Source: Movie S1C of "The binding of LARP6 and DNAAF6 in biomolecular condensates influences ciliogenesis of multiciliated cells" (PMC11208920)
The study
The authors examine two proteins, the RNA-associated protein LARP6 and the dynein axonemal assembly factor DNAAF6, in multiciliated cells of the Xenopus laevis embryonic epidermis, using morpholino (MO) knockdown and mRNA injection.

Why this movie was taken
It belongs to a bead assay of fluid flow at the embryo surface. A stage 26 embryo is held in a mold, and 10 µm latex beads stained with Sudan black are poured above its head part. Pictures are taken immediately afterwards, for 5 s, through a dissecting microscope; the beads serve as tracers of fluid movement. It is a single view with no fluorescent marker, printed clock or scale bar. The four movies have no individual descriptions; from the order of conditions in the matching figure, this one is probably an embryo injected with dnaaf6-MO plus wild-type DNAAF6 mRNA that the MO does not recognise. This assignment is not certain. Many of the movie frames are repeats. The exact frame interval is not certain.

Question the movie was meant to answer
Do beads move along the embryo surface in this condition, and if so in what direction and how fast?

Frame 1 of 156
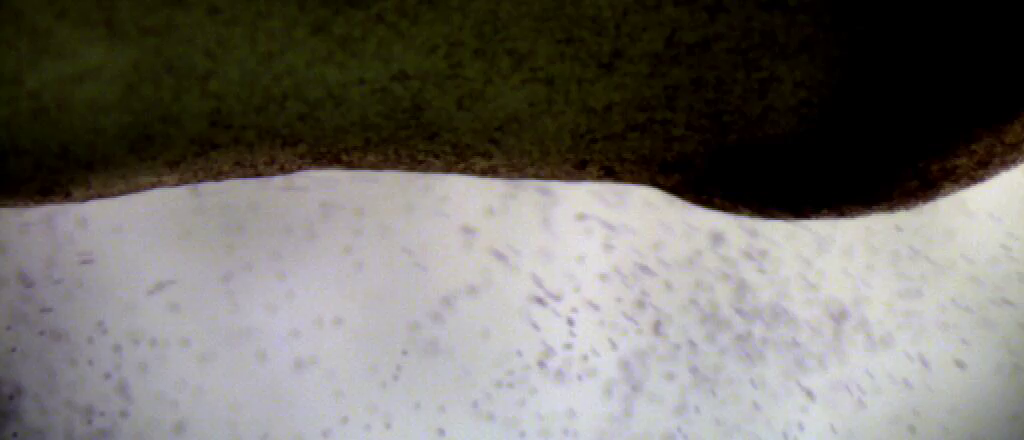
The system is the ciliated skin of a tailbud-stage frog embryo, seen in profile as the dark, pigmented body whose edge borders the bead-filled fluid. Scattered through this epidermis are multiciliated cells, too small to resolve here, each normally bearing a hundred or more motile cilia. In normal *Xenopus* embryos these cilia beat with a shared polarity and drive fluid from head to tail. The beat is powered by axonemal dynein arms, which are preassembled in the cytoplasm with help from factors such as DNAAF6. Losing that step should leave cilia present but weak or immobile. If this is the rescue embryo, the assay asks whether MO-resistant DNAAF6 restores their pumping.

The fluid already appears to be moving. Many beads near the indentation and the darker bulge are drawn into oblique streaks, as expected if they travelled during the exposure, whereas many farther from the skin stay round, so they moved little in the image plane. Streak angle varies along the body, suggesting a curved flow rather than uniform drift. One frame cannot give direction or speed, and because the beads were just poured, leftover currents or settling could also contribute. Cilia-driven flow is therefore plausible but not yet shown.

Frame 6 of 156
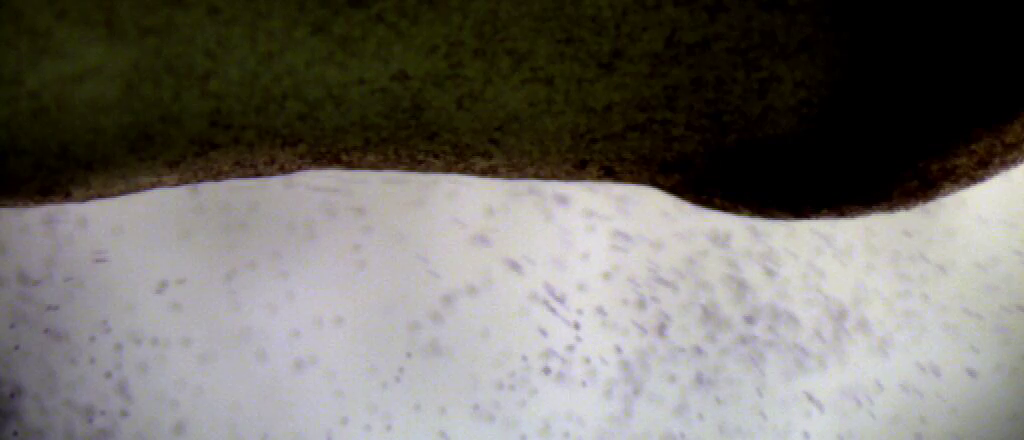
The fluid beside the skin is being carried along the body toward the darker bulge, which gives the streaks of the first frame a direction. Individual beads can be followed: those near the indentation moved about one to two bead widths toward the bulge and slightly away from the skin, along their streaks. On the far side of the indentation, a pair moved in the same general direction, nearly parallel to the body. The embryo's edge stayed fixed, so this is fluid movement and not drift of the embryo. Many round beads farther out barely moved, so the motion is not a uniform current.

A faster layer near the skin fits multiciliated cells beating with a shared polarity, with the bulge probably deflecting the stream outward. This would require working axonemal dynein, as expected if DNAAF6 function was restored, but cilia are not resolved and residual pouring currents remain possible. Whether this direction is head-to-tail depends on which end the bulge marks, which this view does not settle.

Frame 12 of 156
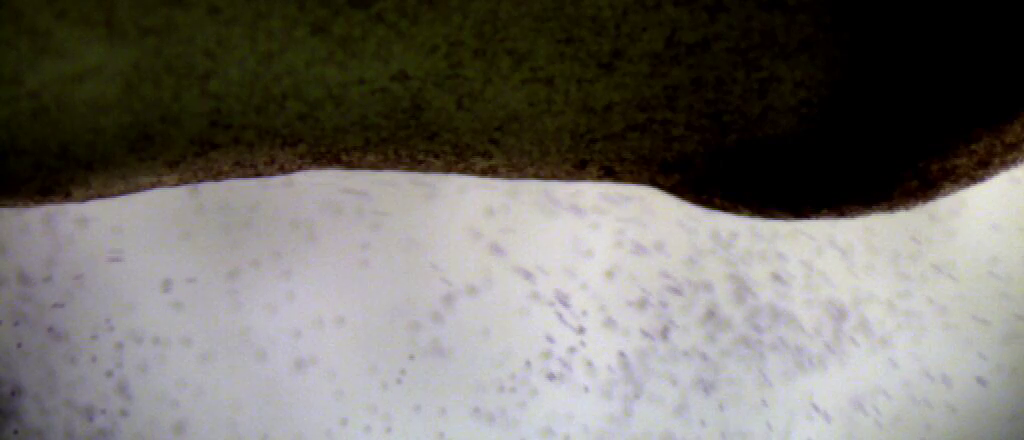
The skin keeps moving the fluid in the same direction: beads still travel along the body toward the bulge and drift outward on approach. The stream also shows a speed gradient. Just before the indentation, trackable beads nearer the skin moved roughly one to two bead widths, while darker beads farther out moved about half a width or less. On the far side of the indentation, the bead pair again slid almost parallel to the body, about as far as before.

This gradient favours a pump at the epidermis. A current left by pouring should be slowest at a passive wall, whereas a ciliated wall drags the adjacent layer fastest. Sustained motion therefore strengthens the case for multiciliated cells beating with shared polarity and working dynein arms, though leftover circulation is not excluded. I would refine my earlier account: some nearly stationary, blurred beads lie among the moving ones, probably at other depths, so distance in this view is not the only factor.

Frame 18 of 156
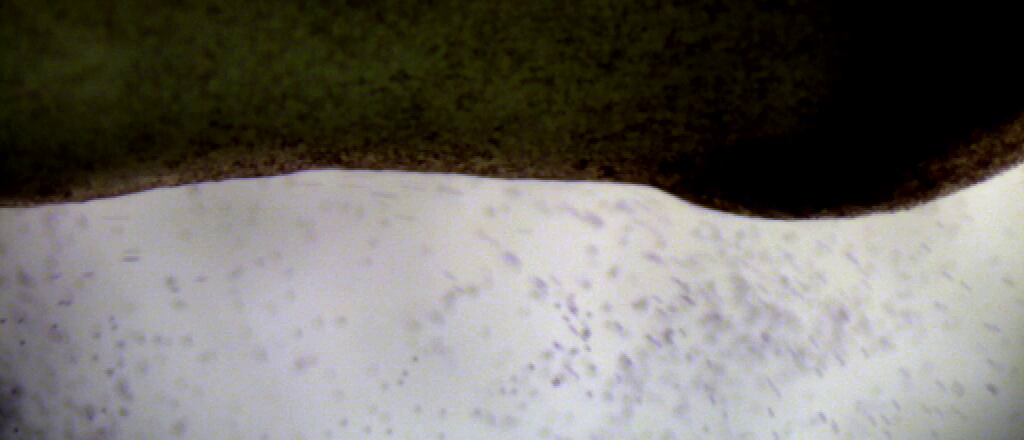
The ciliated skin is still driving the stream with no change of direction, and the gradient seen earlier is still present. Just before the bulge, a bead close to the epidermis moved about two bead widths along the body and slightly outward. Dark beads farther out covered roughly half a width, and a few still farther out hardly moved. The thin streaks bordering the indentation run almost parallel to the skin and are among the longest, so fluid there is also fast. That again fits a surface pump of polarised multiciliated cells with working dynein arms, though beating is inferred.

Beyond the bulge's crest, an isolated bead continues obliquely away from the embryo instead of following the receding skin. The bulge probably redirects the stream outward, and weaker pumping on its far side could contribute. Because repeated images are followed by one displacement, the apparent jump is not evidence of pulsatile ciliary activity and gives no reliable absolute speed.

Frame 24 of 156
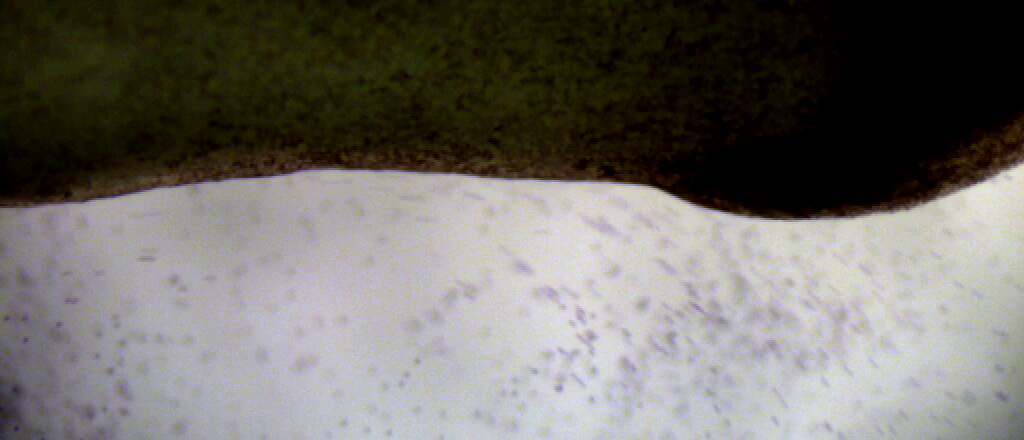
The skin's pump appears steady, with fluid still carried along the body toward the bulge and then deflected outward. Beyond the indentation, the bead pair slid almost parallel to the epidermis by roughly its own streak length. Thin streaked beads before the bulge also advanced obliquely along their own axes. This match between streak and displacement suggests smooth travel during the exposure. Many cilia beating out of step would average into such a flow, although individual beats are too fast and small to resolve here.

Among these moving beads, several round, blurred ones stayed almost fixed. That supports the earlier idea that they lie at another depth, perhaps settled or outside the ciliary stream, and argues against the whole chamber drifting. The persistent, localised flow fits polarised multiciliated cells with working dynein arms, and so restored DNAAF6 function if this is the rescue. Leftover circulation and the head-to-tail direction remain unsettled.

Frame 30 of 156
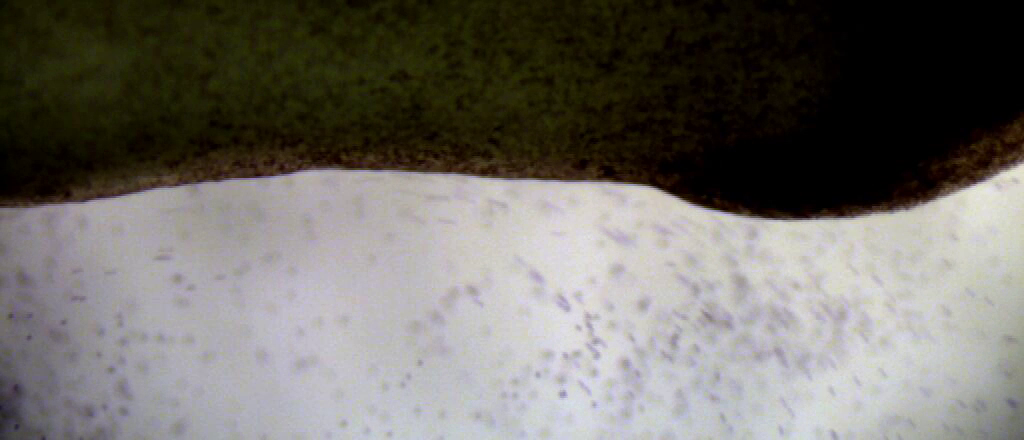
The skin's pump continues unchanged, and its reach into the fluid now shows most clearly on the upstream flank, away from the crowd of beads near the bulge. There, the bead pair nearest the epidermis again slid by about its own streak length. Sharp beads progressively farther out moved less, and the small dark ones farthest out barely shifted. Because these beads look similarly sharp, depth is less likely to explain the gradient. It fits momentum spreading outward from beating multiciliated cells, as viscosity lets the ciliated layer drag neighbouring fluid.

Several outer upstream beads edged slightly toward the skin, whereas those approaching the bulge still moved away from it. The embryo may be drawing in fluid upstream and expelling it near the bulge, although flow simply following the body's contour could look similar. Working dynein arms remain the probable motor; neither the ciliary beat nor the embryo's treatment can be confirmed here.

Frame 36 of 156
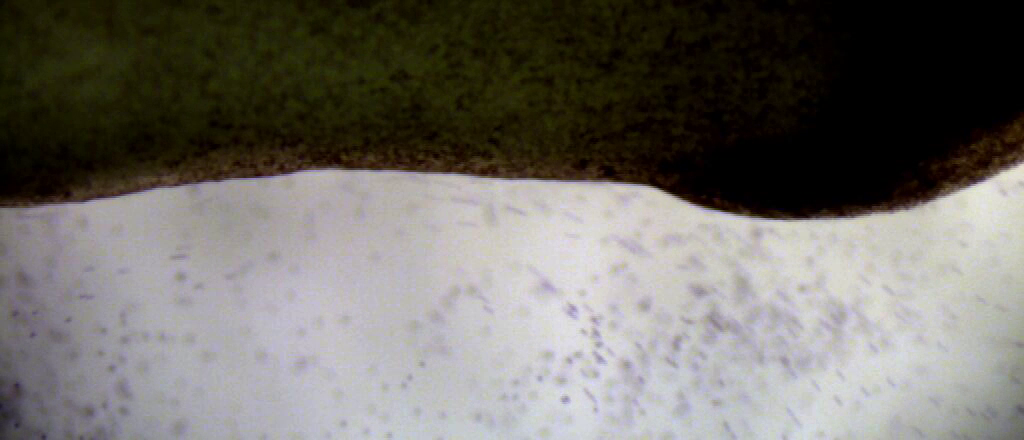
The skin's pump shows no visible change: fluid is still carried along the body toward the bulge, then outward. On the upstream flank, the bead pair advanced by about its own streak length again, whereas beads several bead widths farther out covered perhaps a third of that. Near the bulge, streaked beads moved obliquely away from the skin, and thin streaks beyond the crest kept going in the same sense.

The moving layer is many bead widths deep. With 10 µm beads, it extends well beyond cilia, which in this epidermis are known to be only about 10–15 µm long. Most moving beads are therefore probably never touched by cilia, but carried by fluid the ciliated layer drags along. The embryo's edge stayed still, so muscle twitching, which can begin around this stage, is not stirring the fluid. Polarised ciliary beating with working dynein arms remains the best explanation, and DNAAF6 rescue is still an inference.

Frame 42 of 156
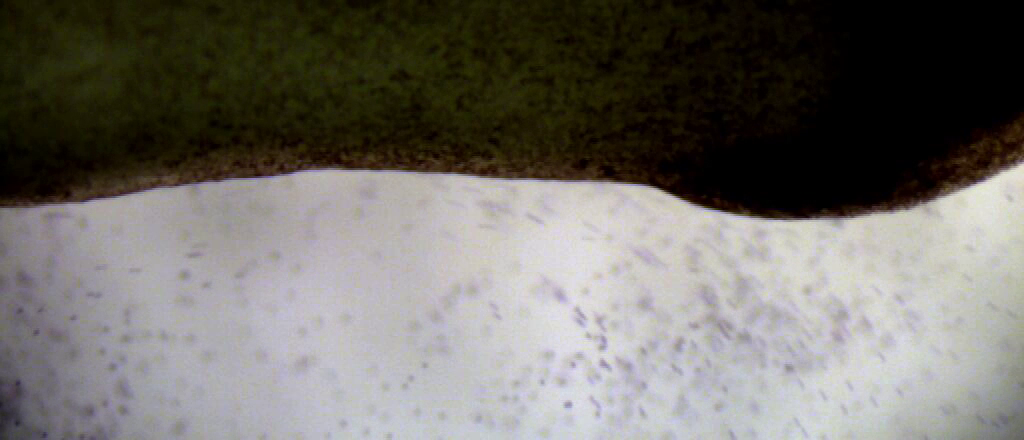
The skin's pump keeps its pace, with no sign of running down. The upstream bead pair again slid nearly parallel to the epidermis by about its own streak length, and a thin streaked bead close to the skin before the bulge moved about three bead widths. Dark beads farther out advanced about one width or less. Beads beyond the crest still headed obliquely away.

At this scale viscosity quickly drains momentum, so a flow that is fastest near the wall and does not fade probably has continuous power from beating multiciliated cells. A slow chamber-wide circulation could still last longer.

If the 156 frames span the stated 5 s, and the sharpest in-focus bead images are about 10 µm wide (moving and blurred ones look up to about half as wide again), this stream moves at very roughly 150–210 µm/s. That suggests substantial pumping, and so many working dynein arms, as rescue by DNAAF6 would predict. One embryo alone cannot show whether rescue is complete; in another study, control tadpole skin moved beads at a mean of about 590 µm/s, but under different conditions [PMC12155070].

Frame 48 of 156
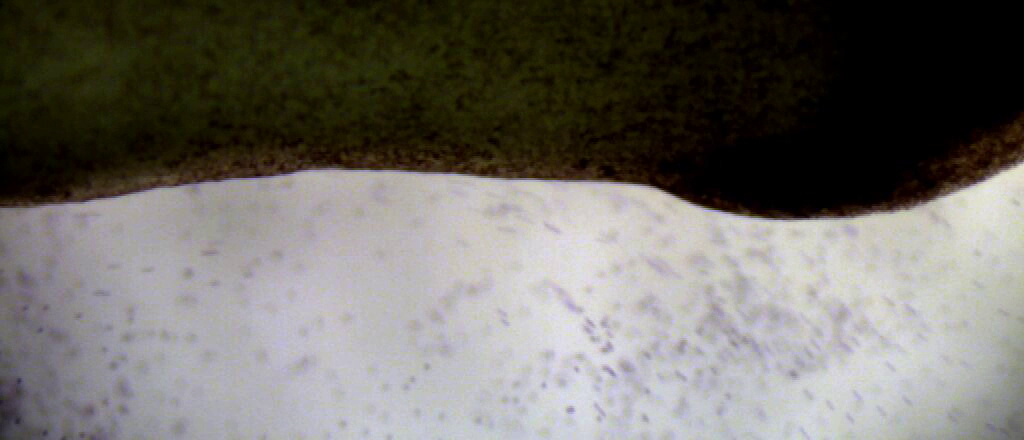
The skin's pump keeps the same direction and roughly the same pace. A bead near the epidermis before the bulge again advanced almost three bead widths, while sharp streaks on the upstream flank moved about two widths nearly parallel to the body. One of the tracked upstream pair is no longer distinct, so only its partner can be followed with confidence.

A loose group of beads heading for the bulge shifted together along its oblique path and largely kept its order. Neighbours travelling this way suggest smooth, laminar flow, expected when viscosity dominates, with little mixing apart from the shear between faster and slower layers. Many multiciliated cells probably contribute to this shared stream. In *Xenopus* tadpoles, such cells are known to move mucus and fluid over the skin, helping to protect it from infection. Working dynein arms remain the likely motor, with DNAAF6 rescue still inferred.

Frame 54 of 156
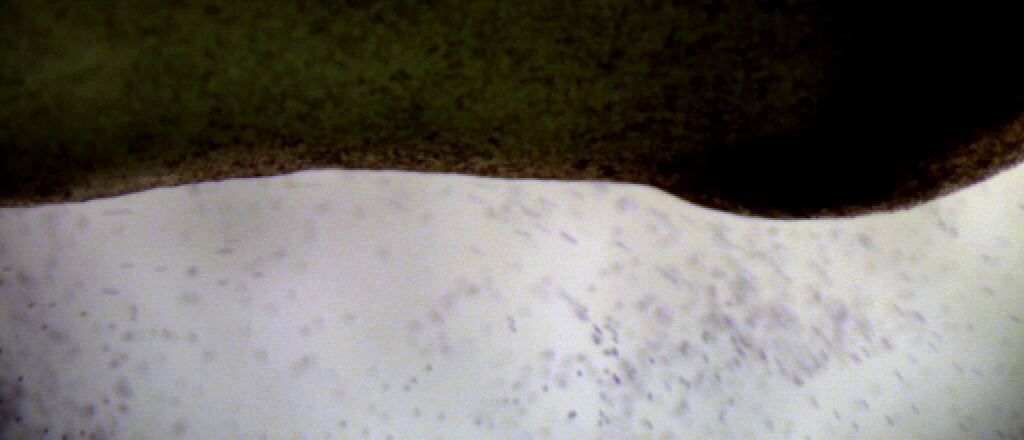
The skin's pump continues in the same direction at roughly the same pace, and the stream now passes the bulge without an obvious loss of speed. A streaked bead before the bulge advanced about two bead widths obliquely away from the skin, while sharp beads on the upstream flank slid one to two widths nearly parallel to it and a few farther out shifted only slightly.

At the bulge's crest, a blurred bead close to the epidermis moved about two widths obliquely outward, as far as the streaked bead before the bulge, although the skin there runs almost flat. The fluid is therefore leaving the surface here while still moving fast. Momentum does not carry a stream past a bend at this scale, so the outward path probably reflects the pressure field set up by pumping on the upstream flank and by the bulge's three-dimensional shape. Weaker or differently aligned multiciliated cells on the bulge could add to it, since their density is known to vary by region in normal embryos, but this path alone does not show that.

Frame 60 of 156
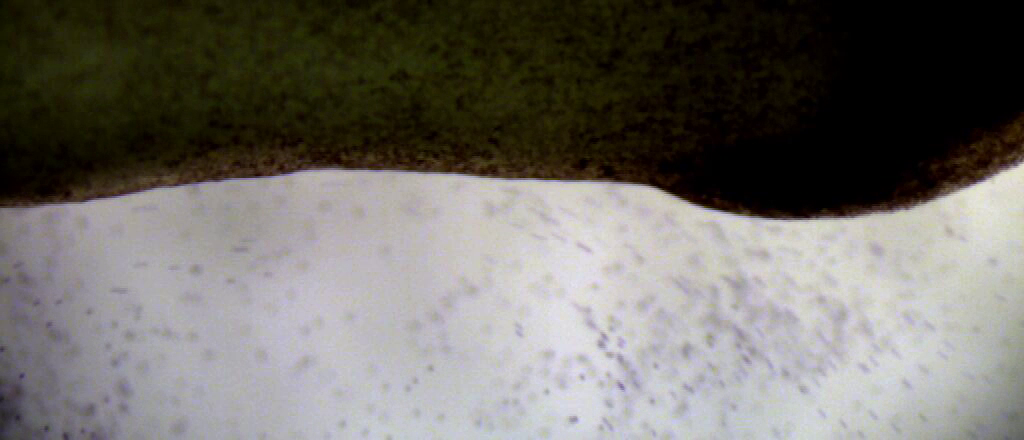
The skin's pump holds its direction and pace, and the beads before the bulge now show how its stream turns away from the body. A streaked bead nearer the skin advanced about two bead widths at a shallow angle to it. Well outside it, a dark bead covered about half that distance on a much steeper outward path. On the upstream flank, streaked beads again slid nearly parallel to the epidermis.

The outer path is steeper than the bulge's own slope, which weakens my earlier idea that fluid simply follows the body's contour. Ciliated skin upstream is probably pushing fluid into a region where it must escape outward, perhaps as one arm of a circulation confined by the mold; no return arm is evident here.

I would qualify the earlier orderly-group description: among the dark beads there, streaked ones shifted past blurred ones, consistent with shear or different depths. Working dynein arms remain the likely motor, and DNAAF6 rescue is still an inference.

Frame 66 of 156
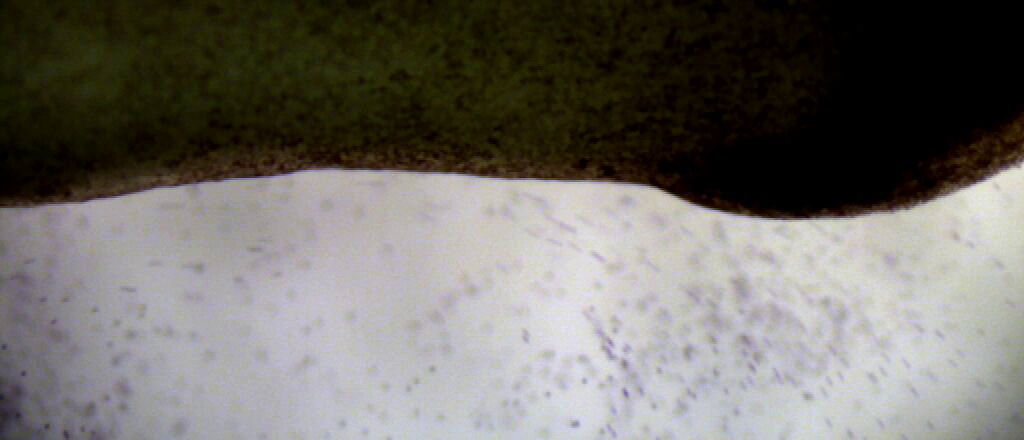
The skin keeps pumping in the same direction, with no clear loss of pace. A streaked bead before the bulge moved about two bead widths obliquely away from the epidermis, while a dark bead well outside it covered about one width on a steeper outward path. On the upstream flank, streaked beads slid one to two widths nearly parallel to the skin, and the outermost shifted half a width or less.

The steady direction matters as much as the speed. In *Xenopus* skin, tissue polarity cues are known to give cilia an initial bias, and the flow they create then helps refine their alignment. Poorly assembled dynein arms could therefore cost an embryo both beating force and coordinated direction. The coherent stream here suggests that enough multiciliated cells both beat and agree on direction, as expected if DNAAF6 was restored. Alignment of individual cells is not visible, and a contribution from chamber circulation remains possible.

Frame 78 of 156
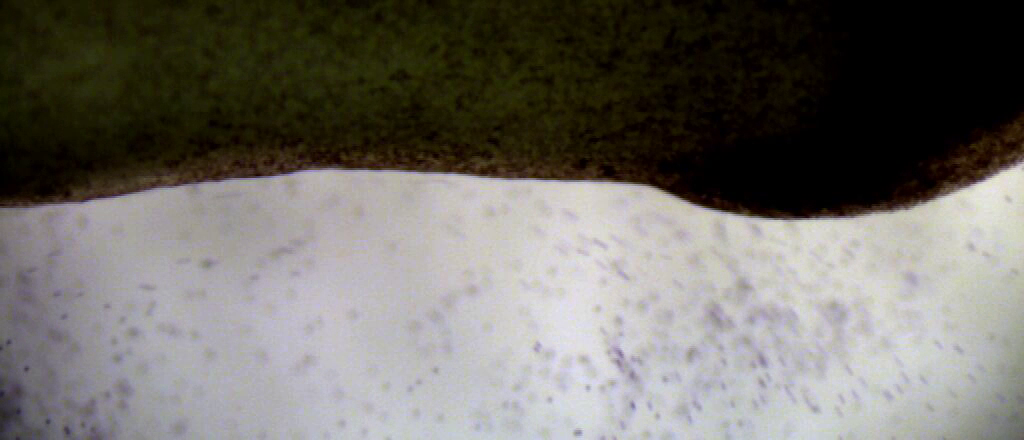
The skin's pump neither surges nor fades. This interval is twice as long as the previous ones, and a streaked bead before the bulge covered about four bead widths in two similar steps, the same pace as before. The dark beads well outside it moved about half as far on their steeper outward path, and several blurred ones barely shifted.

Past the bulge the stream continues as a broad outflow. A pair of beads beyond the crest, fairly close to the skin, moved obliquely outward over only about half the distance of the streaked bead before it. Farther out, roughly 250 µm from the epidermis, a whole band of sharp streaks travelled the same way, covering about two-thirds of that distance. On the upstream flank, fluid at such a distance hardly moves, so the pumped fluid is not stopping at the bulge but being carried off the body. The slower pair could reflect weaker cilia on the bulge, but also shelter behind it or a different depth.

On the upstream flank, streaks slid nearly parallel to the epidermis while outer beads moved less and edged toward it, again consistent with inflow drawn by polarised multiciliated cells. Working dynein arms and DNAAF6 rescue remain inferred.

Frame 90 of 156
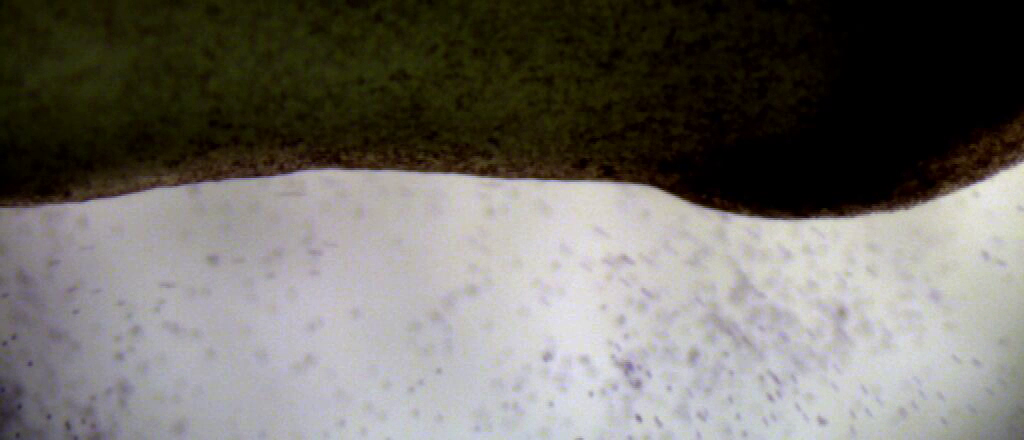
The skin's pump is steady in direction and pace, and it now shows its speed gradient at closer range than before. In the indentation, a long thin streak only about 40 µm from the epidermis slid nearly parallel to it by roughly 115 µm, in two similar steps (scale from the sharpest 10 µm bead images). A streaked pair farther out covered about half that distance in the same direction, and small dark beads well beyond scarcely moved. This places the fastest tracked fluid next to the ciliated surface, where polarised multiciliated cells would apply force, and makes leftover circulation a weaker explanation.

On the stated timing this innermost layer approaches 300 µm/s, well above the 150–210 µm/s I estimated for the fluid farther out.

Before the bulge, streaked beads again travelled about four bead widths obliquely outward past blurred, stationary ones. Working dynein arms remain the likely motor, as DNAAF6 rescue would predict.

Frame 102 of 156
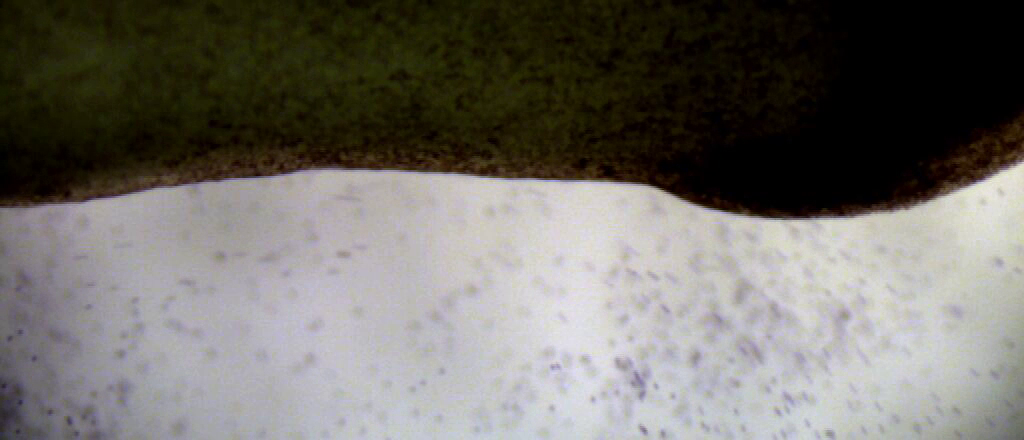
The skin's pump keeps its direction and pace, and the fast bead in the indentation now tests how evenly it works. That bead slid about as far as in the last interval, in two similar steps, even as the indentation left it slightly farther from the epidermis. With sharp bead images as 10 µm, this is about 115 µm per interval, probably enough to pass more than one multiciliated cell. No local surge or stall appeared, as expected if viscosity blends the output of scattered cells into one stream, though coarse sampling could hide brief changes.

Before the bulge, a streaked bead again moved about four widths obliquely outward. An elongated smear there broke into separate beads, so it was probably overlapping tracers and not a mucus strand. Farther out, sharp beads slid off a nearly stationary blurred one, supporting layers moving at different speeds with depth.

Steady, shared drive implies working dynein arms in many cilia; DNAAF6 rescue remains inferred.

